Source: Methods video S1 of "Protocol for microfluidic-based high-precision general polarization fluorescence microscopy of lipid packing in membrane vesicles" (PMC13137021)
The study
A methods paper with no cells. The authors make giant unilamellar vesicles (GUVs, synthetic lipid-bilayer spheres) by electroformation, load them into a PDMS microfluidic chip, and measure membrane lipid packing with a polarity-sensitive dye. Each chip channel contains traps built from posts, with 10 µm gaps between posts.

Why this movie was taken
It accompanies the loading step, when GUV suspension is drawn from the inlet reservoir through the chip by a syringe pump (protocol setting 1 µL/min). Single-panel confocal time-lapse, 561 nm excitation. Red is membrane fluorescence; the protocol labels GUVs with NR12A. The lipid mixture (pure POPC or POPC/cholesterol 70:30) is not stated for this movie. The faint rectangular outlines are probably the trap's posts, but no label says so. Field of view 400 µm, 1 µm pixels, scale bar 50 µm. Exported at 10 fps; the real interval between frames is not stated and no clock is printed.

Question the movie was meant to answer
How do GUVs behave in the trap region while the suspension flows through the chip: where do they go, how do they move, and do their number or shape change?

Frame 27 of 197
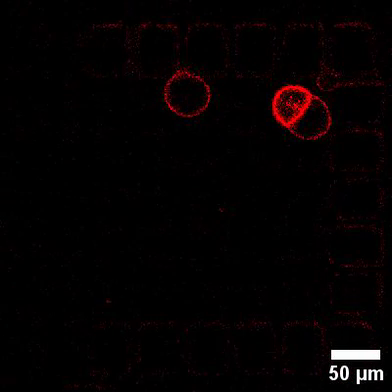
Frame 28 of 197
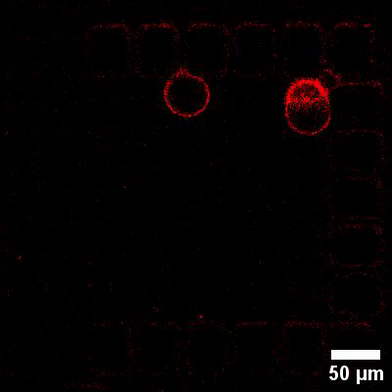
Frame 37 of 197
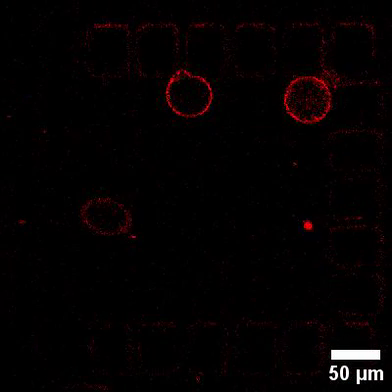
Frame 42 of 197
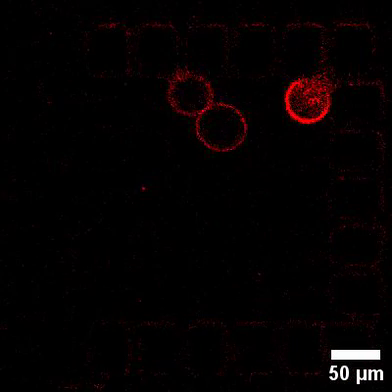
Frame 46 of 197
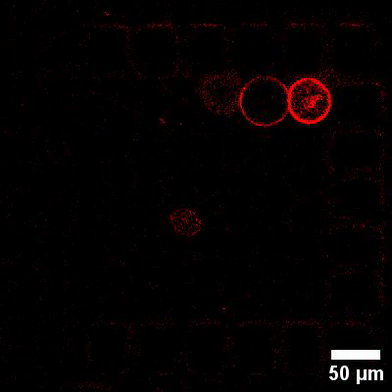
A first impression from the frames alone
The nub may have pinched off and stayed in the gap when the large GUV was pulled away. Seen: at frames 34-40 the trapped GUV has an outlined nub at this gap. After the GUV has moved along the row, a ring about 10 µm wide sits within a few micrometers of the nub's former position (clear at 51, faint at 57), and weak signal recurs there in many later frames. My notes read the ring as a new small vesicle drawn into the vacated gap. The matching place and size suggest another reading: the aspirated nub, or a small vesicle already attached there, was cut off or left behind as the parent was displaced. If so, flow and a collision divided a vesicle with no fission machinery, and the trap changes the vesicles it holds. The loosened GUV also shows a slightly narrower section afterwards (roughly 40 µm), but an off-equator section explains that equally well.

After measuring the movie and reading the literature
Ring in emptied gap probably a new arrival
In the one case seen, a small ring-shaped vesicle appeared in the gap a large trapped vesicle had just left, but the gap looked empty for four frames first, so it was more likely brought in by the flow than pinched off, although neither its arrival nor a cut was seen directly.

Two things could not be tested. The movie has no depth information, and the large vesicle is out of focus in the frames that matter, so a membrane neck cannot be followed. No small vesicle is seen entering the gap either. Everything below rests on one ring after one release.

A giant vesicle about 43 µm wide lodges at a 10 µm gap between two posts and bulges into it from frame 15 to about 42. A second giant vesicle reaches it at frame 39 and rolls past; the first defocuses and moves to the next gap. Soon a small hollow ring fills the old gap. The first reader asked whether this was the bulge, cut off and left behind.

The ring is real: 8 of 9 frames from 49 to 57 are brighter than any of 152 empty-gap frames.

The link to the bulge is weak. At frames 45-48, 4 of 4 frames, the gap is at the empty level by every reading taken. Three larger vesicles that lose focus stay faintly visible, but none is as small as the ring, and the ring itself later fades in two frames without a visible exit. So the empty frames argue against a remnant without ruling one out.

A small spot crosses the chamber at frames 46-47, aimed at the gap mouth, one frame before the ring would be due. This is weaker than it looks: four other small objects were aimed at the same open gap, and 0 of 4 left a ring. The spot is also smaller than the ring.

My reading, at 0.66, is that a small vesicle was drawn into the reopened gap, stuck for about eight frames, then left the plane or passed through. The paper says that vesicles under 10 µm pass the gaps and soft vesicles deform reversibly; a similar trap with an 11 µm gap reports the same size selection.

Two rivals remain. A small vesicle already docked in the gap (0.18) fits frames 24-35, where the nub looks partly separate and reaches the ring's later top, but frames 36-41 show an open bulge. A true pinch-off (0.11) fits the slightly smaller parent outline later, which an off-equator section explains as well; the ring's dimmer rim argues against it only weakly.

Fission is not supported and not excluded. All seven figures were opened and none shows such an event. Fast z-stacks through releases, or two vesicle populations in different colours, would settle it.

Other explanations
1. A separate small vesicle already docked between parent and gap was left behind, out of plane at 45-48. Probability about 0.18. FOR: fuzzy signal to y≈64, matching the ring's top, and a nearly closed parent contour at 24-35; wall-lining signal at 43-44. AGAINST: open bulge at 36-41; 4 of 4 frames at empty level.
2. A piece of the parent was pinched off and left, out of plane at 45-48. Probability about 0.11. FOR: same gap within a few frames; matching width (but the walls set width); slightly smaller parent outline later; the 40 µm photoresist layer implies a channel tall enough to hide it. AGAINST: 4 of 4 empty frames, no neck seen, ring longer than the nub was deep for most of the hold, ring rim dimmer than the parent rim (frame 52: 53 against 100; weak, because small size and focus also dim it).
3. Wall outline, noise or focus drift. Probability about 0.05. AGAINST: above every empty frame in 8 of 9 frames, hollow shape, neighbour unchanged.

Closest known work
Nearest: PMC13137021 itself (opened): same chip, small vesicles pass post gaps, trapped GUVs deform reversibly; no left-behind piece described in the passages read.
PMC7142477 (opened, passages): two-post traps with an 11 µm gap, smaller vesicles more likely to pass; same size selection, different trap.
PMC7756778 (opened, passages): GUVs deliberately and reversibly deformed between narrowing PDMS posts, with stoppers because vesicles slip through; no pinch-off in the passages read.
PMC8609574 (opened, passages): GUVs deform only slightly in a pinched segment and stay stable.
Left as new: nothing established; only one unexplained detail, a small vesicle lodging for about 8 frames in a just-vacated gap. No paper found in these searches describes a post trap cutting a GUV, but only open titles and abstracts were searched.

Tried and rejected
Focus drift as cause: rejected, neighbour unchanged. Gap-wall outline: rejected for the ring, accepted for most later weak signal. Parent size loss as proof of fission: inconclusive. Ring brightness as a match to the parent: inconclusive. Aimed spot as decisive: rejected, 4 other aimed objects and 0 of 4 rings. Defocus control: 3 of 3 larger defocused vesicles stay visible, but none is 10 µm, so a hidden small one is not excluded. Ring leaving on the far side at 57-60: no signal seen. Second release with a remnant: the lower-right GUV at 114-121 only goes out of focus, no ring.

